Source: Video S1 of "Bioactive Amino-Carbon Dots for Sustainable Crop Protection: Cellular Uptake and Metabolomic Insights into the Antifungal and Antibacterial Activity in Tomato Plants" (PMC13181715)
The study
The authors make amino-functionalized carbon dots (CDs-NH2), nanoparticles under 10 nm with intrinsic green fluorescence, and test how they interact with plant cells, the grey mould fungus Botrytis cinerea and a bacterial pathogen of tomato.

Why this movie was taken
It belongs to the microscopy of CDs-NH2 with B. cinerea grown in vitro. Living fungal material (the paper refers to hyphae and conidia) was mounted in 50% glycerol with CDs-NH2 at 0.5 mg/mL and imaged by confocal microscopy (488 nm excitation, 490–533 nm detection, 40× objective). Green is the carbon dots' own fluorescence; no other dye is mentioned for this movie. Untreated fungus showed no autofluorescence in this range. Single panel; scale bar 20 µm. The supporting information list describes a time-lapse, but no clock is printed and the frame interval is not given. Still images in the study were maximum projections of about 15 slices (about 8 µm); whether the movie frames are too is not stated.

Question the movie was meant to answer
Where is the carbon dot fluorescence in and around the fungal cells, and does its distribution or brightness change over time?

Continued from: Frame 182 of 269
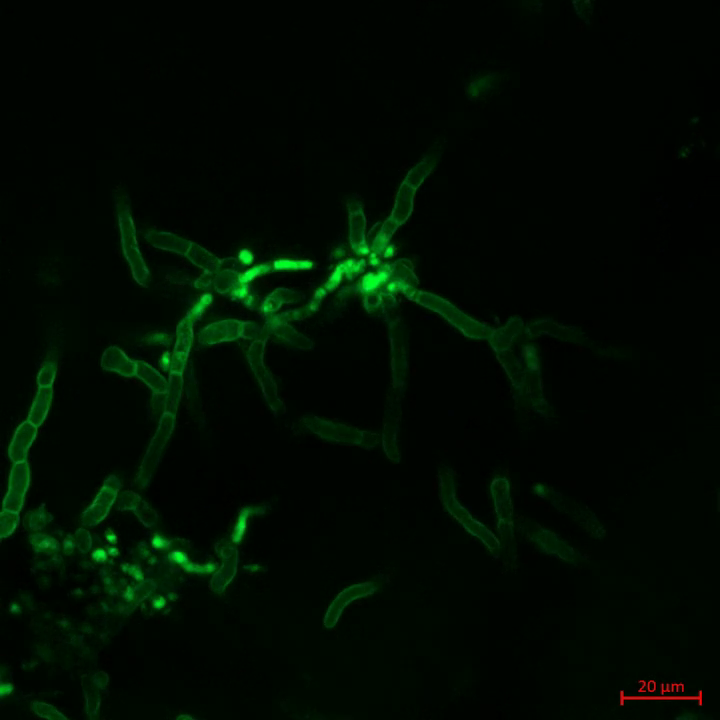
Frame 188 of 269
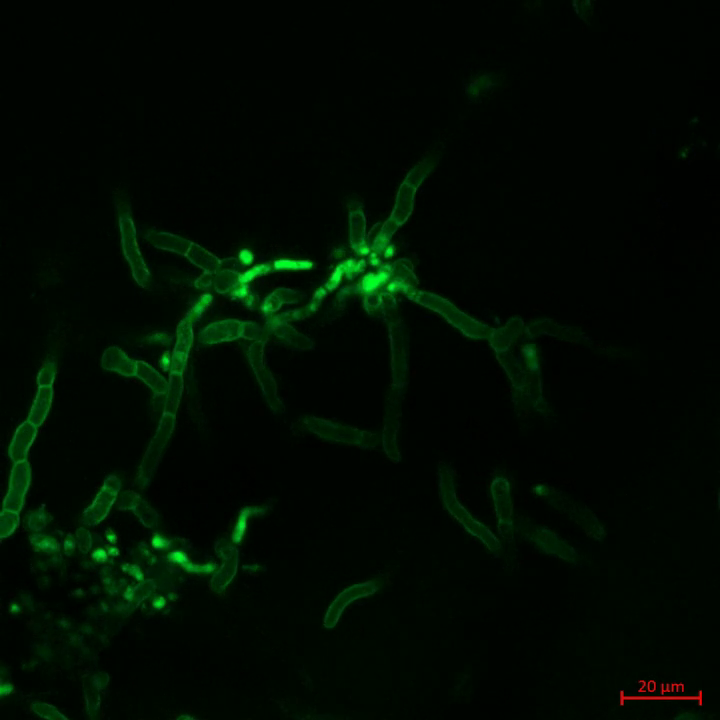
The mycelium holds its CDs-NH2 distribution at the new, darker level. Walls and septa stay distinct around dim interiors, most filled cells at the hub and the colony's lower end stay filled, and no tip advances. The general dimming seen by frame 182 does not continue, as rapid bleaching or release of dots probably would. This supports a one-off change in acquisition or display, although any gap in time at that step remains unknown.

Two compartments move in opposite directions. The bright block in the descending branch at the far junction becomes brighter, so dots may still be accumulating in it, or it is nearing the focal plane. Below the hub, the rounded end of the filled compartment is now a little dimmer as well as its lower part, while the patches beyond its septum keep their level. There is thus no sign of dots passing through; the fading compartment is probably leaving the focal plane, though loss is possible.

The rounded end of the strand beyond the paired hyphae becomes a little clearer in place, so it is probably an already coated hypha entering focus, not growth.

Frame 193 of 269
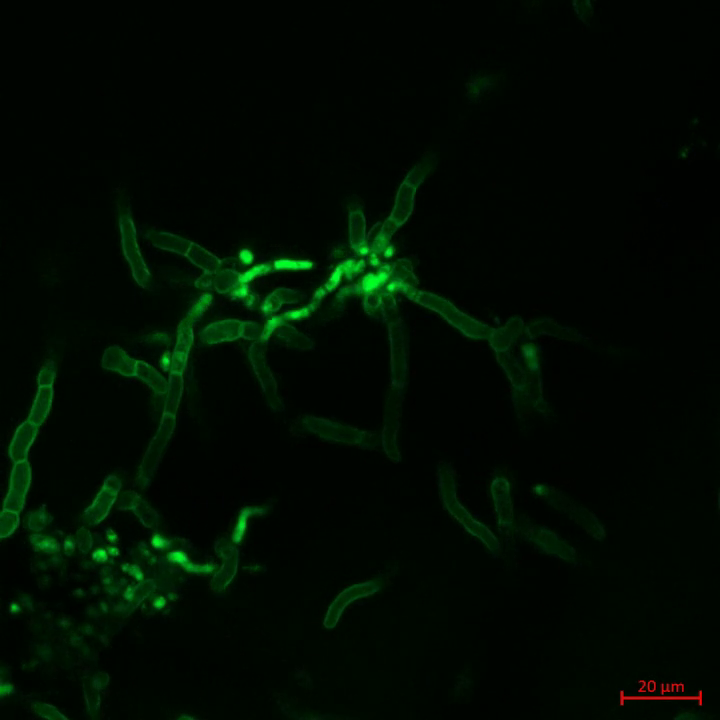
A stretch of hypha about 15 µm long, at the junction end of the beaded chain, has probably just let CDs-NH2 in. It stays dim and blotchy through frame 192, but in the next image, at frame 193, it is intensely labelled. The adjoining outlined hyphae barely change, so neither a depth shift nor a change in detection explains it well. The likeliest cause is sudden failure of this compartment's membrane, followed by dots binding its contents, though no dye shows death.

The signal stops at the curved cross-wall, and the descending hypha beyond remains outlined, which fits a septum confining the damage. The half toward the chain is already intense, whereas the end at the junction is weaker and broken by a gap. Entry may therefore have begun on the chain side, through a breach or the septal pore there, although uneven binding inside the cell could give the same pattern. The adjacent chain does not dim beyond its earlier slow decline, so there is no sign that it supplied the dots; the medium could have.

This is the clearest hyphal filling so far, resembling the small cell's at frame 157.

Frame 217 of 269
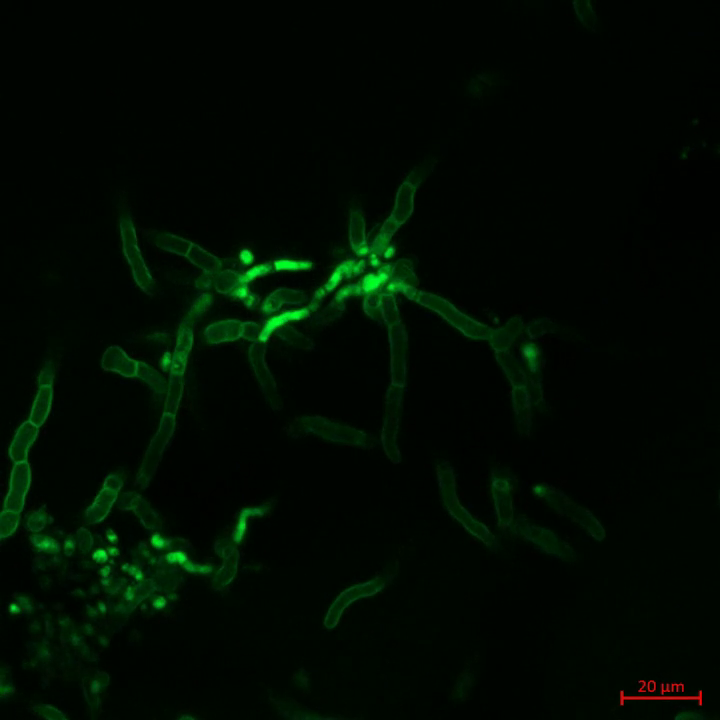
The compartment at the junction end of the beaded chain finishes loading with CDs-NH2. At frame 193 it was still patchy toward the junction; that end then brightens until the compartment is almost evenly filled by about frame 205, three images after it was still dim, and it changes little afterwards. The junction end filling last fits dots advancing from the chain side. The plateau suggests that accessible binding sites approach saturation, unless the display is saturated.

The signal ends sharply at the cross-wall, and the descending hypha beyond stays outlined through frame 217, strengthening the case for a sealed septum. The adjacent chain keeps fading slowly, as it did before the filling, so transfer from it is unproven.

Brightness elsewhere shifts too. The block in the far descending branch strengthens to about frame 217, and small bodies below the filled oval brighten by frame 211. A second strand under the beaded chain sharpens gradually out of haze, more like a filled hypha entering focus than sudden entry. The once-filled compartment below the hub is now a dim haze without sharp walls, which favours defocus over emptying. Ring-like bodies clearer in the hypha just beyond it may be vacuoles or overlying material.

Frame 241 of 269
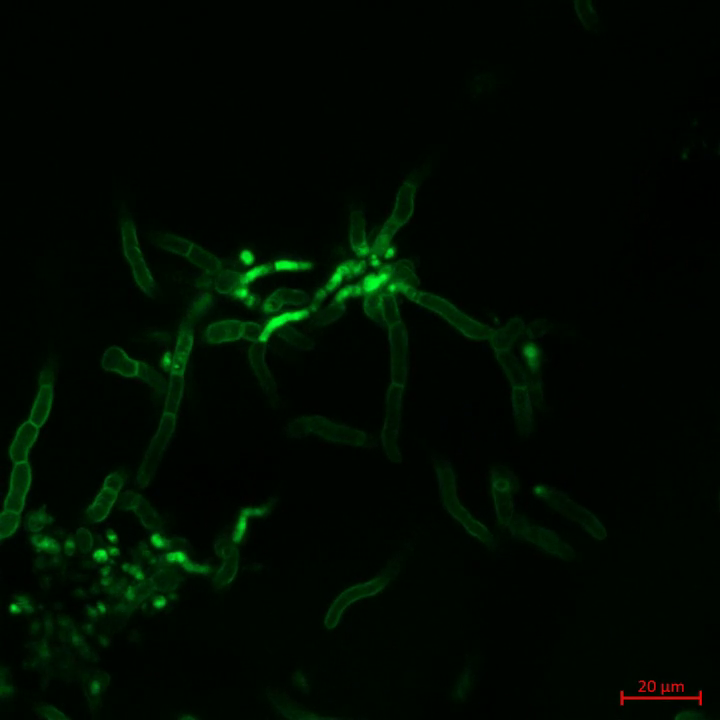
The newly loaded compartment at the junction end of the beaded chain keeps its CDs-NH2, with no visible draining or further spread through frame 241. Its signal stays intense and nearly even, while the descending hypha and the short cells on the other side of the junction remain outlined. Retention beside an almost dark medium fits dots bound to cell contents, since freely diffusing dots should leak back out through a breached membrane. The lasting sharp edge further supports a sealed septum, although signal saturation could hide slow losses.

Elsewhere no compartment clearly fills and no tip advances, so entry still looks like isolated events on top of stable boundary labelling. The bright block in the far descending branch holds its level, and the strand under the beaded chain strengthens slowly, probably still coming into focus. The spots and ring-like outlines in the hypha below the hub keep their places, suggesting that they are inside or attached rather than floating. Most compact bodies at the colony's lower end also keep their positions, so they look like settled cells or fragments rather than drifting aggregates.

Most outlined hyphae and several filled cells dim together by roughly a tenth, and the medium slightly. Slow bleaching probably contributes, alongside the continuing focus drift.

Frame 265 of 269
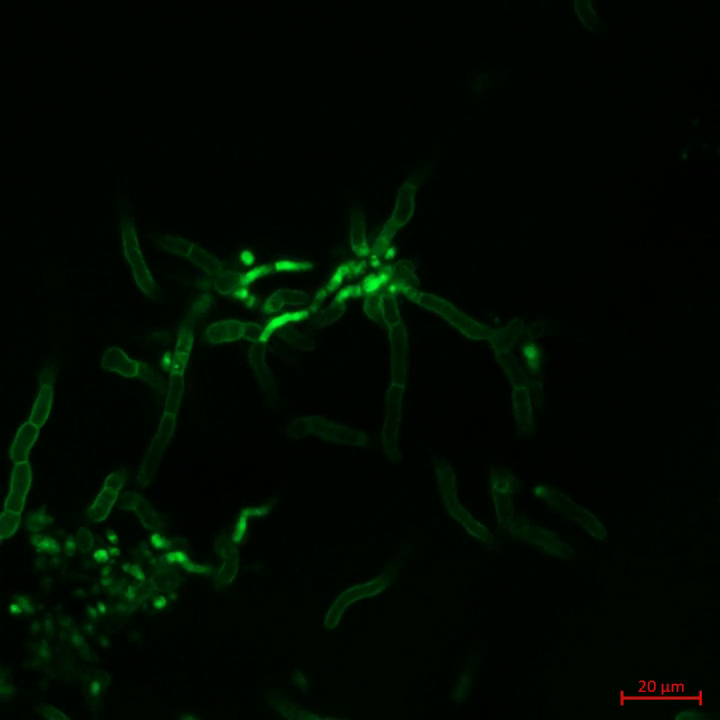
The mycelium has settled: no further compartment fills with CDs-NH2, none in focus visibly empties, and no hyphal tip advances. The compartment loaded at the junction end of the beaded chain stays intensely and evenly labelled. The descending hypha and short cells beyond its cross-wall keep dim interiors, so this septum, probably plugged, still shows no leak. Lasting retention continues to favour dots bound to the cell contents. The compartment below the hub that was filled earlier is now only a broad haze, more like a cell out of focus than an emptied one with outlined walls.

Outlined hyphae and filled cells both lose a few per cent of their brightness, and the medium fades about as much. Because bound and free dots weaken together, slow bleaching is the likeliest common cause; release from the walls would not dim the filled cells or the medium. Depth drift adds to it locally, since a ring-like outline in one of the paired hyphae loses definition.

Over the recorded interval, boundary labelling thus looks largely stable, with local and apparently lasting entry into a few cells. That pattern fits individual barriers failing, but the movie does not show whether the dots cause the failure.

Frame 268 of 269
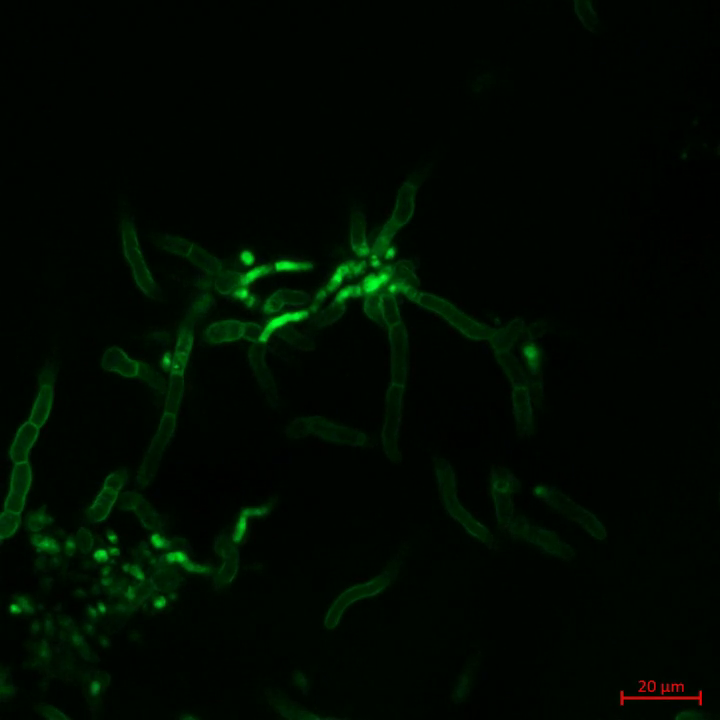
The mycelium is seen here at the same time point as in frame 265: the closing frames hold one image, so their sameness says nothing about whether CDs-NH2 are still binding, leaving or bleaching.

That last image does fix the end state. The compartment loaded at the junction end of the beaded chain is evenly bright up to its cross-wall, and the descending hypha and short cells beyond it are outlined with dim interiors. The bright block in the far descending branch and the filled cells at the colony's lower end have also kept their dots. The spots and ring-like outlines in the hypha below the hub remain in place, as expected of bound or enclosed material. The recording therefore ends with most cells coated and a minority filled. Whether the coated cells are alive and excluding the dots, as seems probable, would need a viability dye to settle.

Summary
*Botrytis cinerea* grows here as septate hyphae, each compartment enclosed by a membrane and wall. The recording starts almost dark. Label on the fungus and a faint signal in the medium then rise, levelling off by about frame 50 in the medium and the dense cluster at the left edge. CDs-NH2 then mark the walls and septa of most compartments around dim interiors, while a minority are intensely filled. The amines probably bind acidic surface groups. Filled cells have probably lost membrane integrity, so that dots enter and bind their contents.

Boundary labelling persists to the end. The firmest fillings are a small oval by frame 157, in a single image step, and a hyphal compartment by frame 193, nearly even by about 205 and ending at a septum. A small round cell and a stretch of far branch brighten by frame 175; other small bodies brighten around frames 121–145 and 211, where loading and focus are harder to separate.

Depth drift, slowing through the recording, reveals and hides hyphae. Steps at frames 92 and 182, where new runs of images begin, also change the medium and are probably technical. Slow shared dimming late on is probably bleaching. No hyphal growth is evident.

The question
The movie answers partly. Location is fairly clear: the dots concentrate at the boundaries of most cells and inside a minority, with little in the medium (frames 83, 133, 188 and 265). Wall and membrane cannot be separated.

Brightness does change over time. Boundary label builds up in the early frames, though focus or detection changes may contribute, and its distribution is then broadly stable. Filling is local: the oval and the junction compartment changed while their neighbours did not. Filled cells retain their dots, apart from one below the hub that fades to a haze, probably by leaving focus. The movie holds only 45 distinct images, in three runs of 15, with unknown intervals, so no rates can be given. Neither cell death nor its cause is shown. In other work, one type of carbon dot stained only dead microbes, including a yeast (PMC6237930), but amine-bearing dots also stained live bacteria (PMC9920602), so a filled cell is not proof of death.

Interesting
1. The compartment that fills at frame 193 stops at a septum while its neighbours stay dim to the end. A plugged pore may confine damage; in *Zymoseptoria*, rapid plugging protected the neighbour of every laser-ruptured cell (PMC5656841). I am fairly confident of the boundary, less of plugging. Laser-wounding single compartments with a viability dye, and imaging tagged Woronin-body proteins or using plugging mutants, would test this.

2. Several filled compartments look narrower, about 2–3 µm, than outlined hyphae at about 4–5 µm, and the oval's bright content is smaller than its earlier outline. Their cytoplasm may have shrunk, perhaps in 50% glycerol, but off-centre sections could look similar. Confidence is low to moderate. Separate wall and membrane dyes, z-stacks, and comparison of glycerol alone with dots in isotonic medium would test this and whether the dots cause damage.

3. The upper part of a descending branch at the far junction is grey at frame 169, a bright block by 175, and keeps brightening until about 217. This may be a compartment that fills more slowly than the one at frame 193, or a filled cell entering focus. Confidence in the change is high, in its cause low. Timed z-stacks with membrane and viability dyes would distinguish them.

